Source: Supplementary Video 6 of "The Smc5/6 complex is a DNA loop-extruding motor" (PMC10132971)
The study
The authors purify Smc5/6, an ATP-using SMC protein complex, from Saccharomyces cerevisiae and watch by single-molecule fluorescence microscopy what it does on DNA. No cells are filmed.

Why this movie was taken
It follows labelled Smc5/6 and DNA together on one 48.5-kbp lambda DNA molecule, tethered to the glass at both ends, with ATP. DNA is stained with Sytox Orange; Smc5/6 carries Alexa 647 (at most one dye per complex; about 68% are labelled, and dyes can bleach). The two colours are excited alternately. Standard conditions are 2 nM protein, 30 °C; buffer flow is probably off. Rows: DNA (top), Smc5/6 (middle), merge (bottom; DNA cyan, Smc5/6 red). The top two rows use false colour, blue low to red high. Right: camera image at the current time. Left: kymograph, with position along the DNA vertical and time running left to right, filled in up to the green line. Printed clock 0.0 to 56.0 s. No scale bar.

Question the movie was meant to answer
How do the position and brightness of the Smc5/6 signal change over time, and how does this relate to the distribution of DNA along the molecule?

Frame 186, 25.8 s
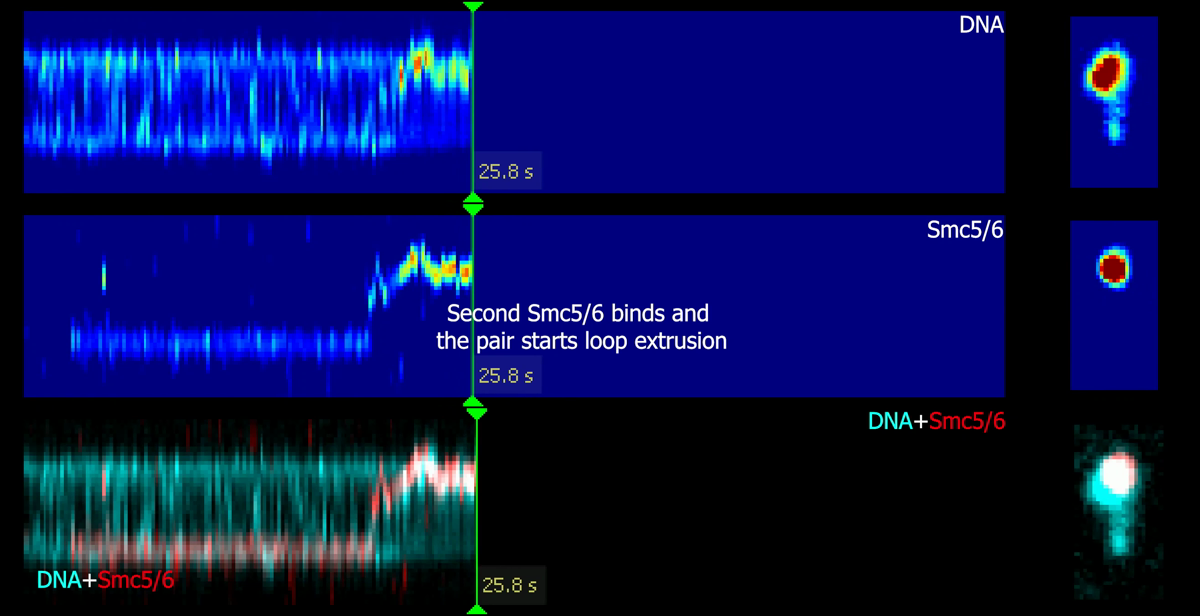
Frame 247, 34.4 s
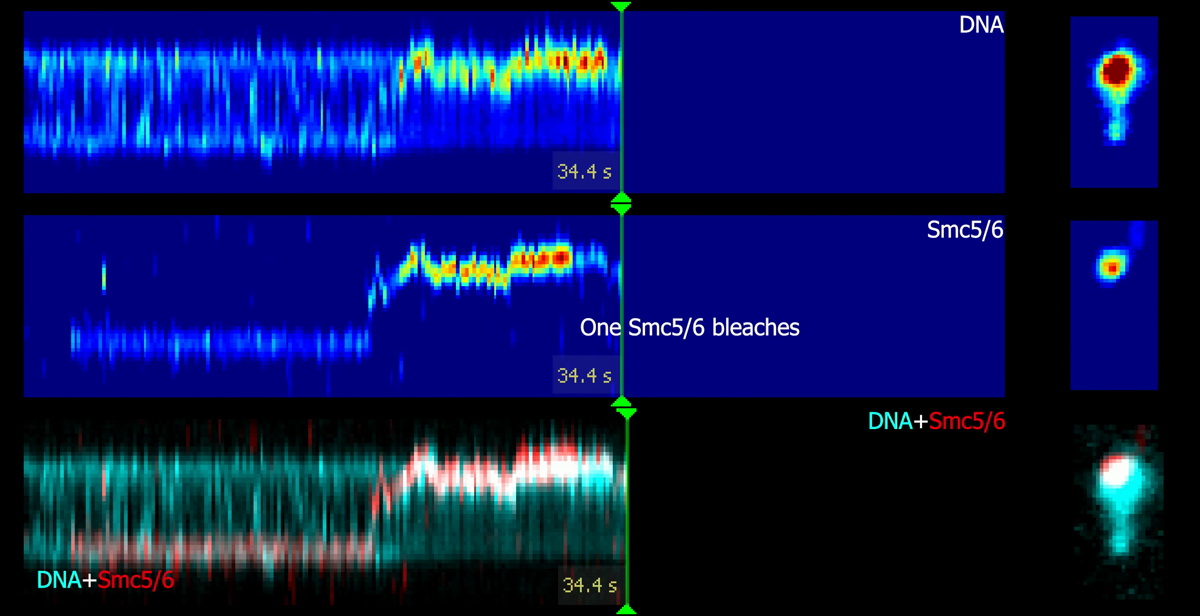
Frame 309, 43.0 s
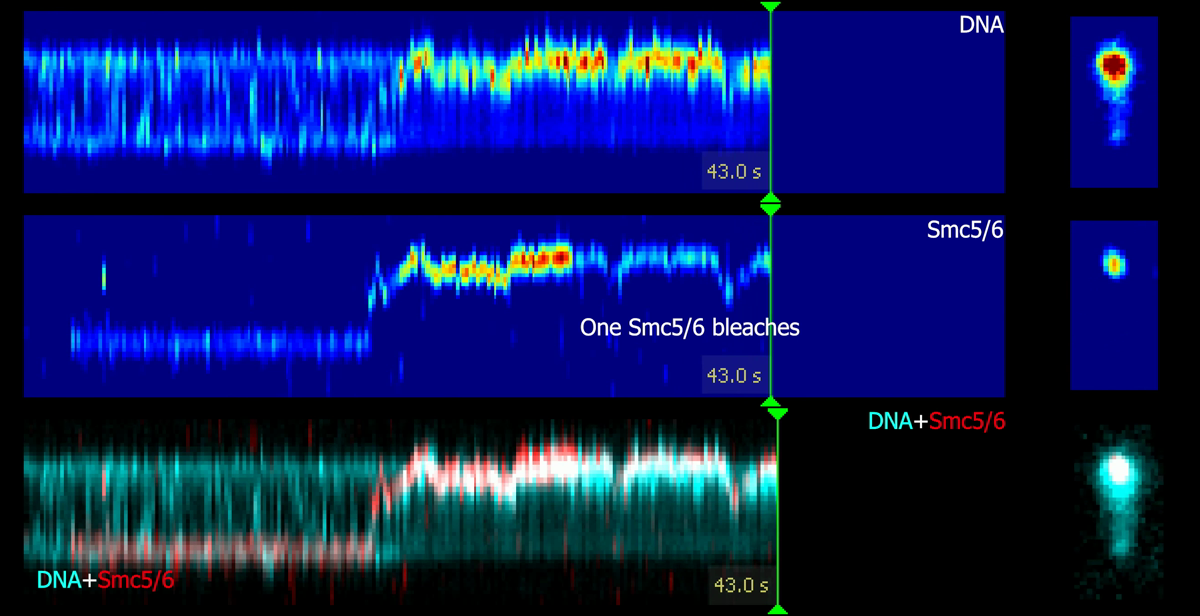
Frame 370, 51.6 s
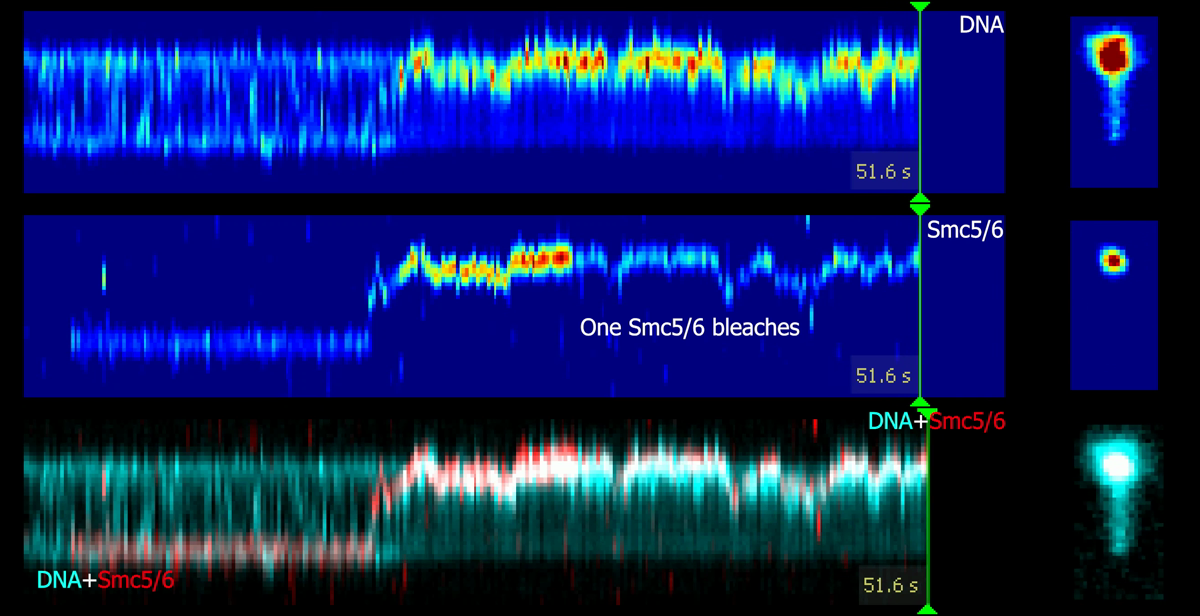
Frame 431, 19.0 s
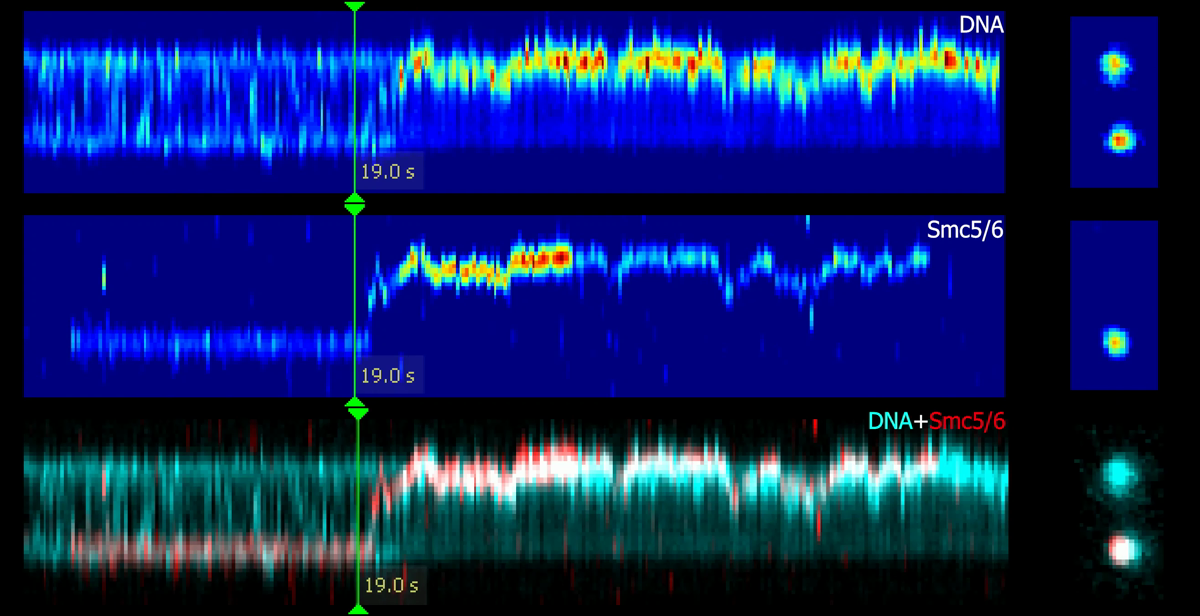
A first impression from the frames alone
Excursions may be slippage on the short near-side arm, not release into the far strand. Seen: the base moves toward mid-molecule by roughly a quarter of the tether spacing (rough estimate from the kymograph), while the far strand brightens only by about a fifth to a quarter (notes) and then reverts. Inference: if the far arm kept all its DNA and simply spanned less distance, its stain per length should rise by a similar or larger amount. The brightening therefore need not mean DNA entered that arm. The near arm, however, must stretch or gain DNA to let the base move inward. At equal tension, base position reads the ratio of the two arms' contour lengths, so DNA probably slipped out on the near side and was taken back. This revises the notes' suggestion that looped DNA leaked into the far strand.

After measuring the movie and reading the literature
Loop base jumps: far strand mostly loses DNA
In three of six brief inward jumps of the protein at a DNA loop's base, the far DNA strand measurably lost DNA, and in none did it measurably gain any; this suggests that the loop slides along the tether, as the authors already describe.

Not testable here: whether near arm plus loop is conserved, and whether tension is equal in both arms. Strip stain drops about 30% in deep excursions, and the loop leaves view at 40.4 s.

A pair of Smc5/6 complexes holds a DNA loop near the upper end of a tethered DNA. The base jumps toward mid-molecule and returns in six episodes, one before the first dye bleaches. The question is whether the far strand keeps, gains or loses DNA.

If it kept its DNA, its stain per length should rise ~37% in the deep jumps. The raw kymograph rises 25% or more, but light beside the strand rises too (wings 14 to 25). With that removed the strand rises 4-5% in the merge panel and 8-18% in the clipped jet panel.

Per event, against nearby rest frames, far-arm total falls in 3 of 6 events (0.71-0.95, below 1 in at least three of four estimates), including both deep ones. One more leans down without excluding 1. Two small ones, 34 and 48 s, fit no change (0.94-1.10). None rises significantly. Resampling whole events and shifting the far edge and display offset leave the pooled value at 0.82-0.91. Density against length gives slopes -0.2 to -0.4, not -1. Videos 2 and 4 show a flat long arm (-0.16, -0.06), but Video 4's fast changes (-0.50, to -1.13) cannot exclude -1, and its short arm gives -0.84, which shows that the measure can respond but may be haze.

So the reader was right on two points: brightening is not evidence of release into the far strand, and the near arm probably gains DNA, though a near strand is clear in one frame only. The preferred picture, an intact far arm, fails in 2 of the 3 named events and survives at 34 s on three time points. I favour the loop sliding along the tether (about 55%), possibly with some near-side slip. Cause is untested. The fastest step, 6.7 rows in 0.4 s, suggests passive motion or sudden release, since the motor runs at 1.1-1.5 kbp/s.

The paper states that halted loops move either way and shows it; labelled loops wander in Fig. 2 and Extended Data Fig. 5, and Fig. 3e is this molecule, without arm analysis. Cohesin loops in the same assay switch sides or shrink within 0.4 s. What is left is an approximate arm budget for one molecule: ordinary, low interest.

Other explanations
1. Near-side slippage with the far arm keeping all its DNA (the finding's model). Fits 2 of 6 events (34, 48 s) and cannot be excluded for the one at 50 s; fails in 3 of 6, including both deep ones. About 10% as the sole account; a mixture of sliding with some near-side slip, about 15%.
2. Looped DNA released into the far strand (earlier note). Needs the far total to rise: significant in 0 of 6 events; 34 s is up to 1.10 with wide intervals (0.83-1.56). Residual haze only inflates the value. About 3%.
3. Loop haze and display scaling. Explains about half or more of the raw rise, likely for the brightening, but not the Smc5/6 displacement.
4. Base pinned at the end with slack near arm, released to force balance. Fits the fast 40 s step and the paper's statement that Smc5/6 stays bound at DNA ends. Untested: the loop blob hides the near end. About 12%.
5. Out-of-plane or flow disturbance. Loop out of view at 40.4 s and lower stain totals go with it; the 2.8 s event at 43-46 s with the loop in view goes against it as sole cause. About 5%.

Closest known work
Nearest: PMC10132971 (source, opened): same protein, assay and behaviour, loops moving along DNA either way; left as new is only an arm budget for one molecule's excursions.
PMC10132984 (cohesin and CTCF, passages opened): same two-tether stained-DNA assay; reports reeling switching sides and loop shrinkage by several kb within 0.4 s or gradually, leaving reversal versus slippage open. Differs in protein, in that the shrinkage followed barrier encounters, and no reversible base excursion was described in the passages read.
Other hits in checks were seen as openings only.

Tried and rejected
Loop plus arm conservation: abandoned, strip total not conserved. Raw kymograph density alone: rejected, haze in wings. SV2 lower arm (-2.85): rejected as haze near the loop. Equal tension: not testable; one frame agrees, but SV4 short arm is 72 against 27 in the long arm. A pooled bootstrap over single frames was replaced by per-event and whole-event resampling, which showed that the deep class rests on two events and that two small events show no far-arm loss. Centroid at 45.0-45.2 s (rows 3.3 and 22.3) is a stray spot.

